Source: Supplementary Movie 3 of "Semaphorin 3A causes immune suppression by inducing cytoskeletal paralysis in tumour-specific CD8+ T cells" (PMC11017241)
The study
The authors examine how the secreted guidance protein SEMA3A, which binds the co-receptor NRP1, acts on activated CD8+ T cells, using mouse tumour models, imaging of isolated T cells and patient kidney tumour samples.

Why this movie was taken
It belongs to the experiments on T cell contact with an activating surface. Mouse OT-I CD8+ T cells, activated for 48 h, were pre-treated for 30 min with 5 µM fluorescently labelled SEMA3A (S-P-I form, no His tag), then added to a supported lipid bilayer carrying H2Kb-SIINFEKL (the peptide-MHC their receptor recognises, not shown in colour), CD80 and ICAM-1. Magenta: SEMA3A; green: CD80 on the bilayer; blue: ICAM-1 on the bilayer. The cells themselves carry no other described label. Single merged panel; the movie legend says TIRF, while the methods describe a confocal microscope for live bilayer imaging. One frame per 20 s, 45 frames, printed clock 00:20 to 15:00 (min:s). Scale bar 10 µm.

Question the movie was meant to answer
How are bilayer CD80 and ICAM-1 distributed over time where T cells land, and how does this compare between cells with differing SEMA3A signal?

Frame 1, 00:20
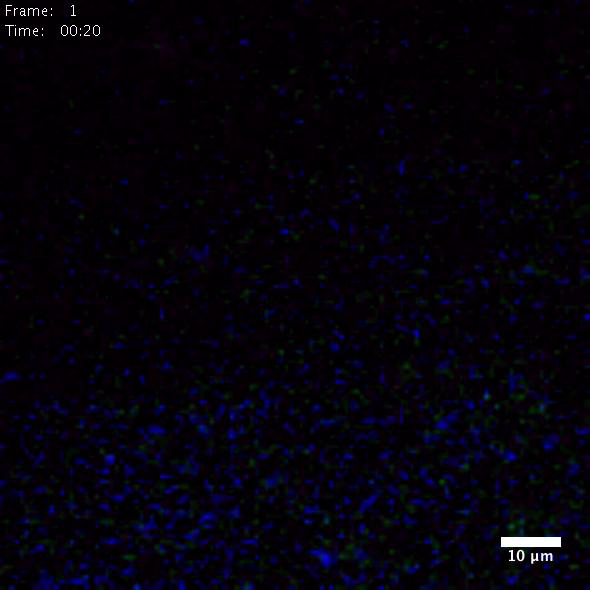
The bilayer stands in for an antigen-presenting or target cell, and at this moment it is waiting: no T cell has yet visibly organised its ligands. Its proteins can diffuse laterally, so a T cell can drag them into a pattern. OT-I receptors recognise the unlabelled H2Kb-SIINFEKL, CD28 binds CD80, and the integrin LFA-1 binds ICAM-1. In well-formed synapses described in other work, actin flow carries receptor and CD28 complexes inward, while LFA-1–ICAM-1 forms a surrounding adhesive ring. CD80 and ICAM-1 therefore report what the T cell's receptors and cytoskeleton are doing. SEMA3A acts through NRP1 with plexin co-receptors, which in neurons remodel actin and collapse growth cones; the experiment asks whether T cells carrying more SEMA3A build this contact differently.

Here ICAM-1 and CD80 lie in faint, scattered speckles, with no ring, central cluster or cell-sized footprint, and no distinct SEMA3A-bearing cell stands out. Because the T cells carry no other label, a cell with little SEMA3A could be hovering above or just touching down unseen. ICAM-1 is stronger toward one side of the field, more probably from uneven focus or illumination than from cell-driven recruitment, since the gradient spans many cell widths.

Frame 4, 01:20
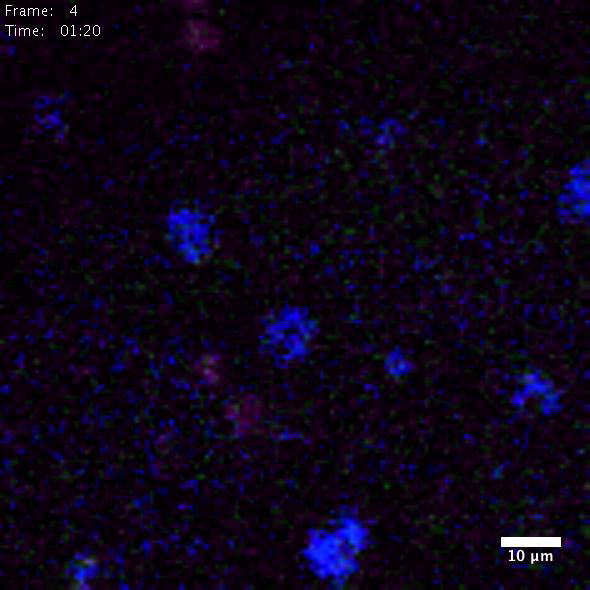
T cells are now landing and gripping the bilayer, with the integrin side of the contact leading. LFA-1 engagement is probably trapping mobile ICAM-1 beneath each cell: the first patches appear by 00:40, and by 01:20 about eight footprints are present, the largest roughly 10 µm across. One cell's contact grows from an irregular, armed patch into a filled footprint within 20 s, fast enough to suggest actin-driven spreading. Another contact weakens over the same interval, so early adhesion is not always stable. Some footprints have gaps, but none is yet a clear adhesive ring around a CD80 cluster; CD80 remains mostly scattered, with only a hint in one small contact.

A few faint SEMA3A patches, probably labelled cells near the surface, show little ICAM-1 enrichment, while the strong ICAM-1 footprints carry little SEMA3A. This fits weaker adhesion with more SEMA3A, but these cells could simply have arrived later or be hovering. The initial ICAM-1 gradient has narrowed but not vanished, and free CD80 shares it, which supports an imaging origin over cell-driven recruitment.

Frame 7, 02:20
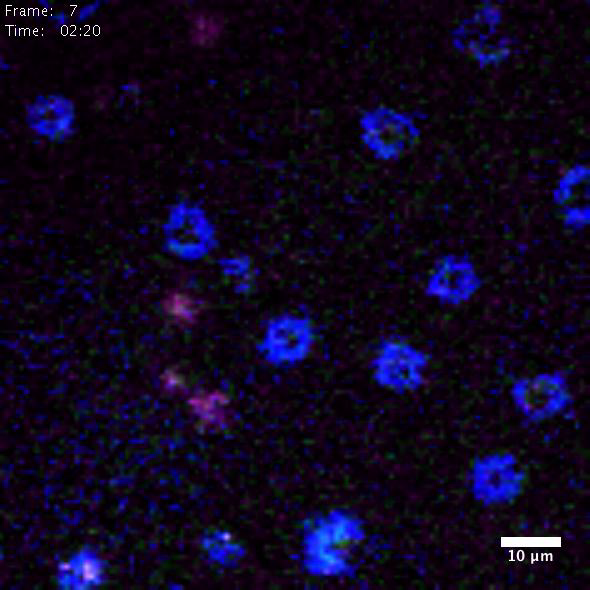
The T cells are now sorting their contacts into an outer integrin zone and a cleared centre, the first step toward a bull's-eye synapse. About a dozen ICAM-1 footprints are present, and most have become rings 8–10 µm across. The central cell opens its patch into a ring within 20 s, then tightens it slightly. A cell landing at 01:40 goes from a small patch to a ring in 40 s, so sorting closely follows spreading. Inward actin flow and crowding by receptor–ligand complexes probably exclude LFA-1–ICAM-1 from the middle. Faint CD80 specks occupy a few centres, but no compact cluster has formed; the unlabelled peptide-MHC may already be there.

The earlier inverse link between SEMA3A and ICAM-1 weakens: a contact near the lower edge now combines bright SEMA3A with strong ICAM-1, though without a clear ring. Other SEMA3A-bearing patches brighten and shift without ICAM-1 enrichment, suggesting cells near the bilayer but poorly adhered, or simply late arrivals.

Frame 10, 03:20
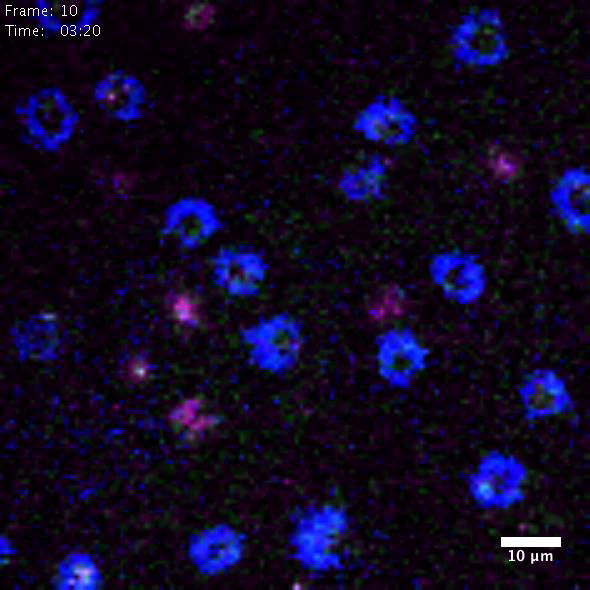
New T cells keep landing and repeating the same sequence: ICAM-1 is captured in a small patch, the contact spreads, and then the centre clears. Two patches that were only fragments at 02:20 are footprints with cleared middles by 03:20, and a cell just touching down at 03:00 has a broad patch 20 s later. Established rings mostly persist at 8–10 µm, probably because inward actin flow balances peripheral spreading. The dimmer ICAM-1 at 03:00 affects the whole field, so it is a brief focus or exposure dip, not de-adhesion. The large lower contact stays an open crescent, and the central ring becomes lopsided, suggesting uneven actin flow or incipient migration.

CD80 is still faint and off-centre inside several rings. SEMA3A-bearing patches increase and some sharpen, but most still lack an ICAM-1 ring, including one visible since the start of this interval; late arrival alone therefore explains them less well. One shifts about 6 µm, as a poorly anchored cell might. Yet a new ring with SEMA3A specks shows the block is not absolute.

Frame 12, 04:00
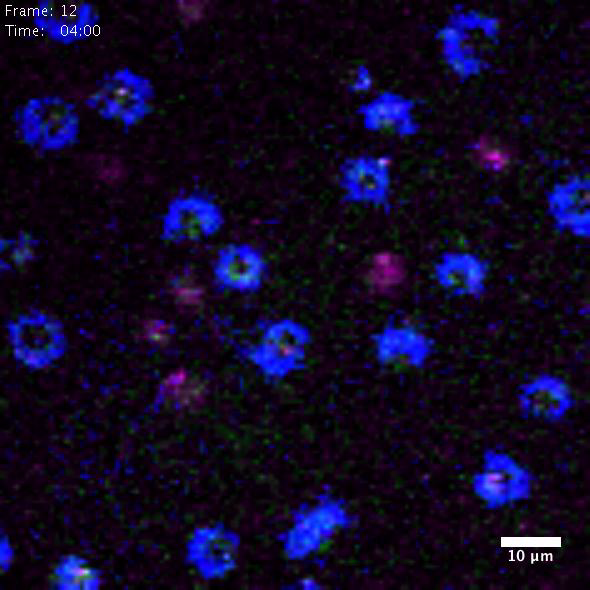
Some established synapses are now losing symmetry while newer ones complete theirs. At least four rings, including the one near the upper right edge, open into crescents by 04:00, and the large lower contact closes up into an elongated band. Local loss of LFA-1–ICAM-1 adhesion or uneven actin flow probably breaks the ring; in other work such crescents often precede crawling, but these cells have barely moved. Meanwhile the faint contact near the left edge becomes a full ring within 40 s, and new small ICAM-1 patches appear.

CD80 is beginning to organise: one contact gathers it centrally at 03:40, then shows it along the ring's inner margin, while others have it at the crescent mouth, consistent with weak CD28 capture.

The ringless SEMA3A patches shift the same way, several by about 5–7 µm and mostly in the last 20 s, while ICAM-1 contacts stay put. Shared drift suggests loosely attached cells carried by fluid, better than independent crawling. SEMA3A specks within several ICAM-1 contacts again argue against an absolute block.

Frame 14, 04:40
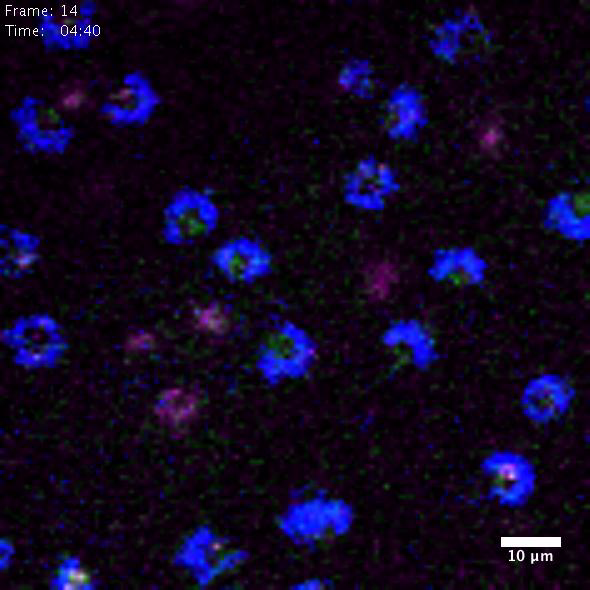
CD28 engagement is becoming visible as the cells gather CD80 into the area cleared of ICAM-1. By 04:40 at least five contacts hold a diffuse CD80 patch inside the ring or at a crescent's mouth, clearest at the right edge and in the central cells. Tight inward-driven clusters are still missing, so capture is probably weak or costimulatory complexes remain dispersed.

The integrin zone is also starting to travel around the rim. In 40 s the ICAM-rich side turns about 65° anticlockwise (as displayed) in a cell right of centre, about 60° clockwise in the neighbour beneath it, and about 80° clockwise in the compact contact near the upper right. Some openings and closures are therefore one gap relocating, probably as actin assembly shifts along the edge. The upper-right corner contact loses about half its ICAM-1, through rearrangement or detachment.

Four of five ringless SEMA3A patches swing back about 3–6 µm, reversing their earlier shift while ICAM-1 contacts hold their places, as loosely held cells rocked by fluid would. Meanwhile the small left-edge contact gains ICAM-1 around its SEMA3A specks, and the lower-right synapse keeps SEMA3A inside its opening ring, so bound SEMA3A does not preclude adhesion.

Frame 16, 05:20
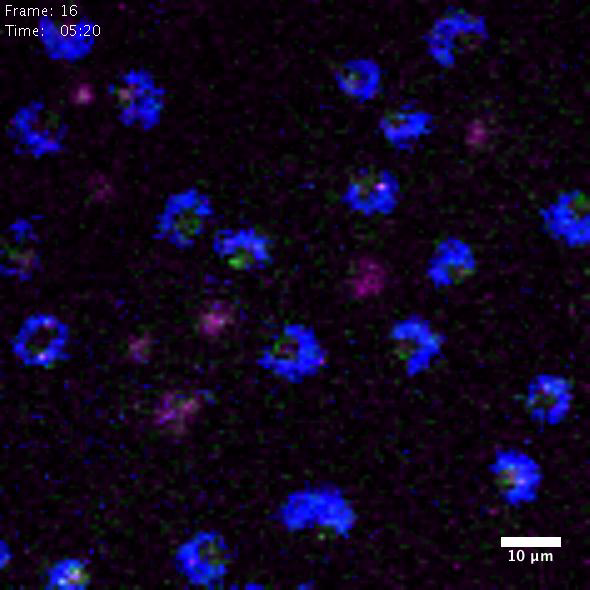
The T cells keep remodelling their integrin contacts, and CD28 capture now produces a compact CD80 cluster. In one central cell the ICAM-1 zone advances about 2 µm and opens behind, while its diffuse CD80 stays almost in place and concentrates into a bright spot at the mouth over 40 s. Adhesion leads and CD80 lags, as expected if actin flow is now lopsided, though actin is not labelled. In most other contacts CD80 remains weak.

Several cells continue to turn their ICAM-rich side in the sense they began: anticlockwise right of centre and in the central ring, clockwise in the neighbour beneath and the compact contact near the upper right, by about 30–50°. The open lower crescent becomes a ring, a small upper patch clears its centre, and the filled lower band bends into a crescent. The upper-right corner contact regains ICAM-1, so its loss was temporary.

In the ring above the centre, a SEMA3A spot appears at the inner edge after one at the outer rim; inward flow could carry it, but two separate spots would look the same. The left-edge SEMA3A-bearing contact loses ICAM-1. About six ringless SEMA3A patches persist, shifting only 1–3 µm, which favours tethered but poorly adhered cells over freely drifting ones.

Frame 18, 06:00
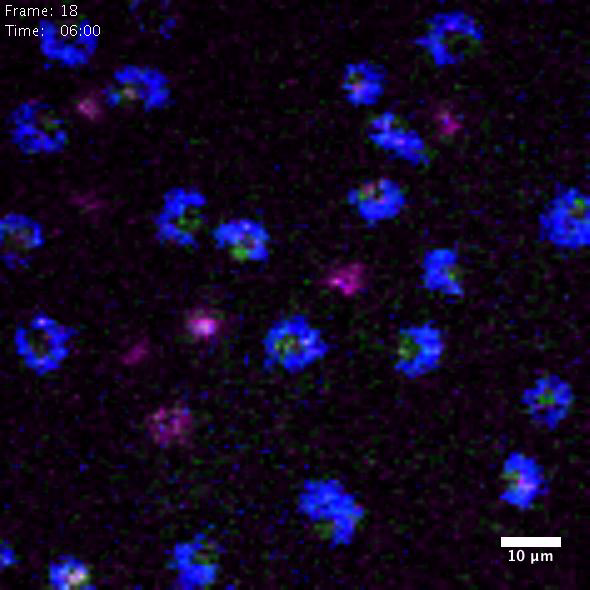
The adhered T cells keep their adhesive zone moving around the rim, so a ring that seems to break and reseal is often one weak sector relocating, and CD80 stays with the gap. Since 05:20 the ICAM-rich side has turned about 60° anticlockwise in the cell right of centre and about 90° in the central ring, which, open at 05:40, is nearly closed around diffuse CD80 by 06:00. The compact contact near the upper right turns about 85° clockwise, and the large lower crescent follows the same way more slowly. The compact CD80 cluster persists for the full 40 s while ICAM-1 partly wraps it and edges a further 1 µm ahead, suggesting stable CD28 capture behind an advancing front. The upper-right corner contact returns to a near-complete ring.

The left-edge contact rebuilds ICAM-1 around its SEMA3A. The bottom-left contact keeps bright SEMA3A with CD80 and ICAM-1. The SEMA3A spot above the centre fades by 05:40, leaving diffuse signal at the ring's gap.

The ringless SEMA3A patches still gain no ICAM-1. Some sharpen, probably as cells press closer. The brightest, left of centre, also gives diffuse CD80-channel signal that similarly SEMA3A-bright patches lack: weak CD80 capture or autofluorescence of a damaged cell.

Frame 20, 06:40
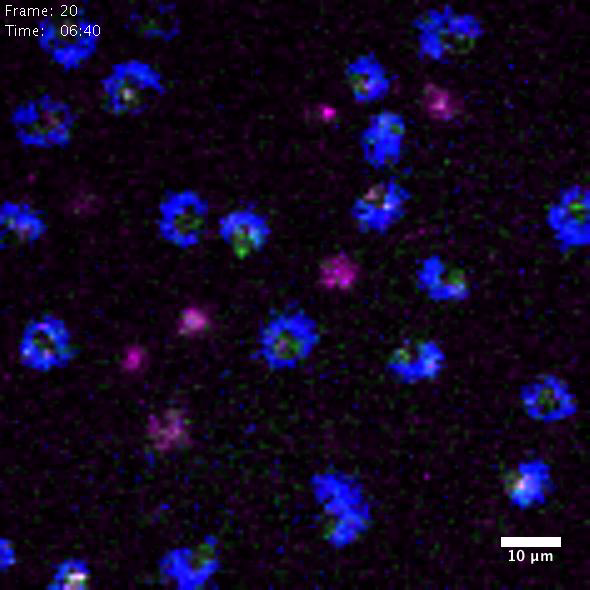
Several adhered T cells rotate their ICAM-rich side steadily, each in its own sense, and the CD80-holding gap turns with it. As displayed, ICAM-1 moves clockwise by about 55° in the cell right of the lower-centre ring, in the compact contact near the upper right and, slightly less, in the large lower crescent. It moves anticlockwise by about 35–60° in the cell right of centre, the central ring and an upper-left contact. These are the directions each has followed since about 04:00, so this is a persistent circulation rather than random resealing, probably an actin-driven edge wave; the whole cell turning would look similar. Opposite senses in neighbours exclude stage motion. The compact CD80 cluster persists, now stretching from its cell's centre to the mouth as the ICAM-1 front advances nearly 2 µm.

In the lower-right contact, SEMA3A brightens and overlaps CD80 at one edge as ICAM-1 fills in, so SEMA3A-bearing cells can capture both ligands, although channel bleed-through could add to the overlap. Ringless SEMA3A patches mostly persist without ICAM-1; the upper-left one disappears by 06:20 and stays gone, suggesting its cell lifted away.

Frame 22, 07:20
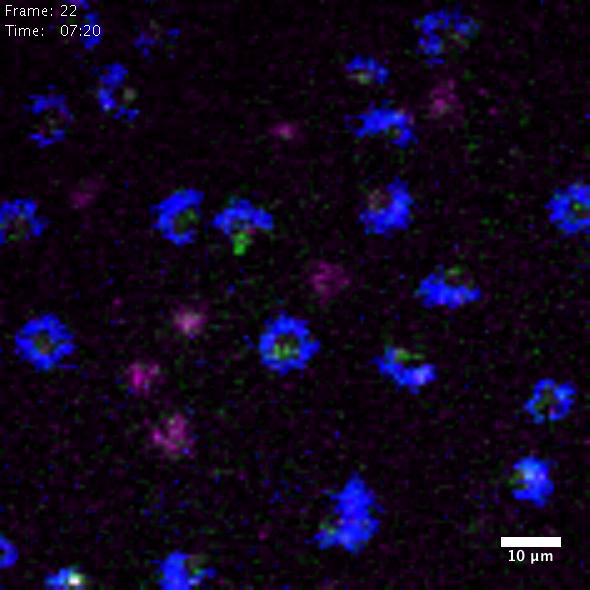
One T cell has become a slow motile contact, with its integrin-rich side leading and its CD28-rich side trailing. In the cell with the compact CD80 cluster, ICAM-1 flattens into an arc by 07:00, and CD80 projects beyond the opening by 07:20. The arc advances about 1.5 µm in this interval and about 7 µm since 04:40, while CD80 moves much less and now lies about 4 µm behind. In other work this asymmetric layout marks a motile contact, or kinapse; OT-I cells can form these on bilayers (PMC5775504).

Other cells polarise without leaving. The two crescents right of centre open wider with CD80 in their mouths while turning about 50–60° in opposite senses, and the compact contact near the upper right turns about 75° clockwise. The central synapse keeps a closed ring around CD80.

ICAM-1 weakens and fragments in several upper contacts together but holds below, so focus may contribute as well as de-adhesion.

The SEMA3A–CD80 overlap in the lower-right contact fades while ICAM-1 persists, so it was transient. Ringless SEMA3A patches mostly dim, still without ICAM-1; the small bright upper one spreads, fades and shifts about 7 µm, consistent with a poorly anchored cell.

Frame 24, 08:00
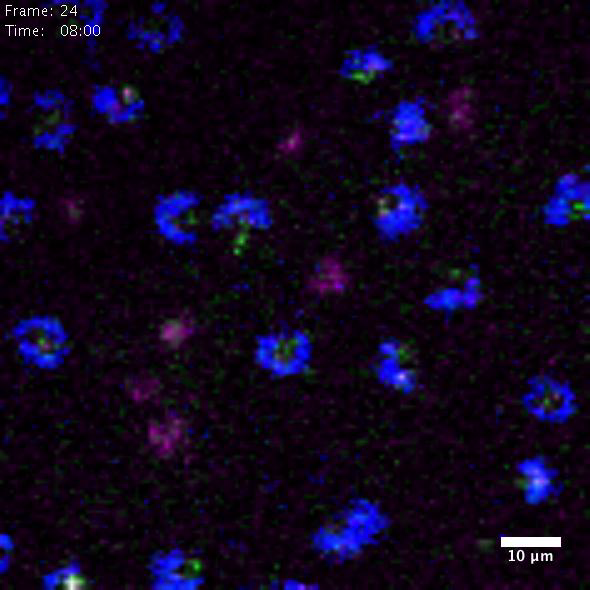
The trailing CD80 in the most polarised cell is being stretched while other contacts circulate in place. The CD80 cluster, still thick at 07:20, is drawn out by 07:40 and is a dimmer, beaded tail about 7 µm long by 08:00, while the ICAM-1 arc edges about 1 µm ahead. CD28–CD80 complexes are probably held back behind the adhesive front; dimming by about a third could mean spreading or some release.

The compact contact near the upper right shifts its ICAM-1 about 4 µm, from band to arc to compact patch, but this is a clockwise quarter turn around a nearly fixed centre, continuing its earlier circling, and not crawling. The crescent right of centre swings the opposite way around CD80 that stays nearly fixed. The cell between them re-wraps its opening, enclosing a mixed SEMA3A–CD80 spot at the inner margin, so polarity remains reversible. ICAM-1 recovers in several upper contacts, so their fading was not lasting detachment.

Ringless SEMA3A patches still gain no ICAM-1; one left of centre dims markedly, perhaps as its cell lifts away.

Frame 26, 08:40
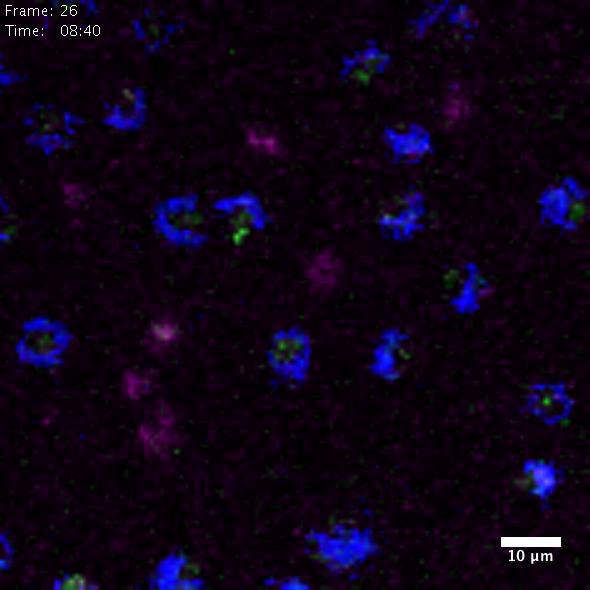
Adhered T cells are keeping hold of CD80 while they rearrange the integrin side around it. In the most polarised cell, the beaded CD80 tail brightens and recompacts by 08:20 and stays compact at 08:40, so its thinning was not lasting loss. CD28–CD80 probably stays anchored while ICAM-1 thins into a one-armed hook. The crescent right of centre swings its ICAM-1 from below its CD80 to beside it, about 40° anticlockwise, with CD80 moving only about 1 µm; the cell beneath turns by a similar angle the other way, and the resealed cell above reopens. By contrast, the far-right ring holds a small central CD80 spot from 08:20, closer to a classic bull's-eye.

The compact contact near the upper right shifts another 3 µm or so as it continues clockwise round the same centre, so it is revolving in place. ICAM-1 fades first in upper contacts, then at 08:40 across the whole field with CD80 and SEMA3A, so focus or exposure explains much of this, including the apparent narrowing of the central ring.

SEMA3A patches still gain no ICAM-1 ring: the small upper one dims, then reappears stretched about 4–5 µm away, while another left of centre brightens, suggesting fluctuating closeness to the bilayer.

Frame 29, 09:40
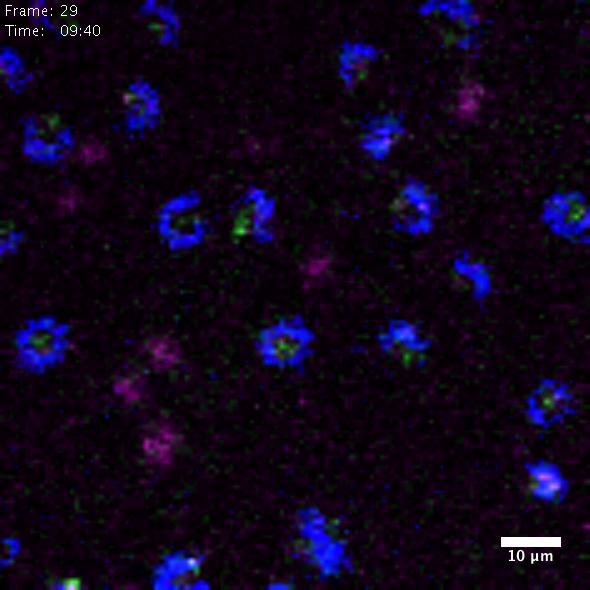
The adhered T cells keep swinging their integrin-rich side around captured CD80. The cell right of the central ring turns about 85° clockwise, carrying its ICAM-1 from beside its CD80 to above it by 09:20, with CD80 moving little. The most polarised cell now changes heading: its ICAM-1 passes clockwise to one side and moves about 3 µm, while the CD80 tail, beaded at 09:20, shortens to about 4–5 µm and stays about 4–5 µm from the ICAM-1. CD28–CD80 is thus neither left behind nor drawn back in; the adhesive front pivots around it, probably through actin assembly shifting along the edge. The right-edge contact encircles its CD80.

The compact contact near the upper right swings about 5 µm back across its own footprint as its clockwise circling continues. ICAM-1 dips field-wide at 09:20, then recovers, so that was imaging, and the central ring's changing width follows these dips.

SEMA3A spots reappear inside the compact lower-right ICAM-1 contact, which has slid about 6 µm outward since 04:40. Ringless SEMA3A patches still recruit no ICAM-1: the small upper one almost vanishes, and a faint one appears beside a left crescent, consistent with transient, poorly anchored contact.

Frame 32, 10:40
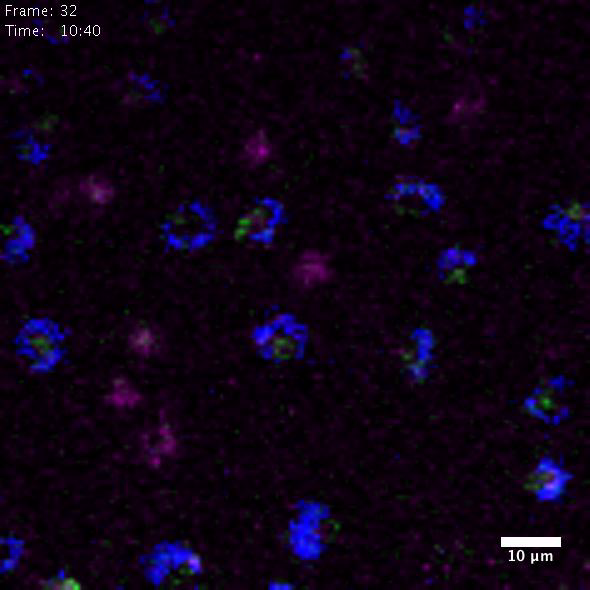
The adhered T cells keep circulating their integrin-rich side around the CD28-rich side. Right of centre, one cell swings ICAM-1 from beside its CD80 to above it, while the cell below swings it the opposite way around nearly fixed CD80, each by about 70–75°. Opposite rotations argue against stage drift and for each cell setting its own polarity, probably through actin. The compact contact near the upper right goes fastest, about 140° clockwise in this minute. By contrast, the cell above the right-of-centre pair now leaves its place, its ICAM-1 arc leading by about 2–3 µm with faint SEMA3A and CD80 behind. The left-central crescent closes into a thin ring, and the central ring opens by 10:20, then re-wraps its CD80.

SEMA3A does not prevent polarisation: the lower-right cell keeps SEMA3A while its compact ICAM-1 opens and CD80 appears on the cleared side.

ICAM-1 fades everywhere from 10:20, by over half in upper contacts and about a third below, so a focus or exposure dip with some tilt adds to any real de-adhesion. The small upper SEMA3A patch rebrightens meanwhile, as expected if its cell sits above the bilayer. Another patch shifts several micrometres, again without capturing ICAM-1.

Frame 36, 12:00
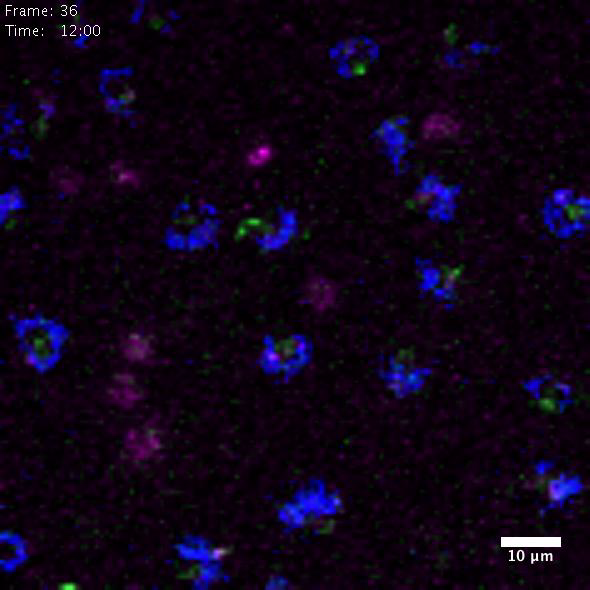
The adhered T cells now show three behaviours: circulating adhesion in place, slow travel, and a stable centred synapse. Two cells right of centre swing ICAM-1 about 105° in opposite directions around almost fixed CD80, and the compact contact near the upper right turns about 170° clockwise. In the most polarised cell, CD80 forms a bright arc opposite the ICAM-1 crescent by 11:00 and moves little as ICAM-1 edges about 2–3 µm further, opening the distance to about 5.5 µm, probably because CD28–CD80 is held back while actin-driven adhesion renews ahead. The cell above the right-of-centre pair also moves another 2–3 µm with its ICAM-1 leading. By contrast, the left-edge synapse keeps a closed ring around CD80 with no turning, and the right-edge one re-encloses its own.

An upper contact goes from fragments to a ring with a CD80 spot at its inner edge. Its neighbours also regain ICAM-1, so their earlier fading was not lasting detachment.

SEMA3A persists in the lower-right ICAM-1 contact. The small ringless upper patch, almost stationary through this interval, condenses into a bright spot by 12:00, perhaps through closer apposition or SEMA3A–NRP1 clustering, yet still recruits no ICAM-1.

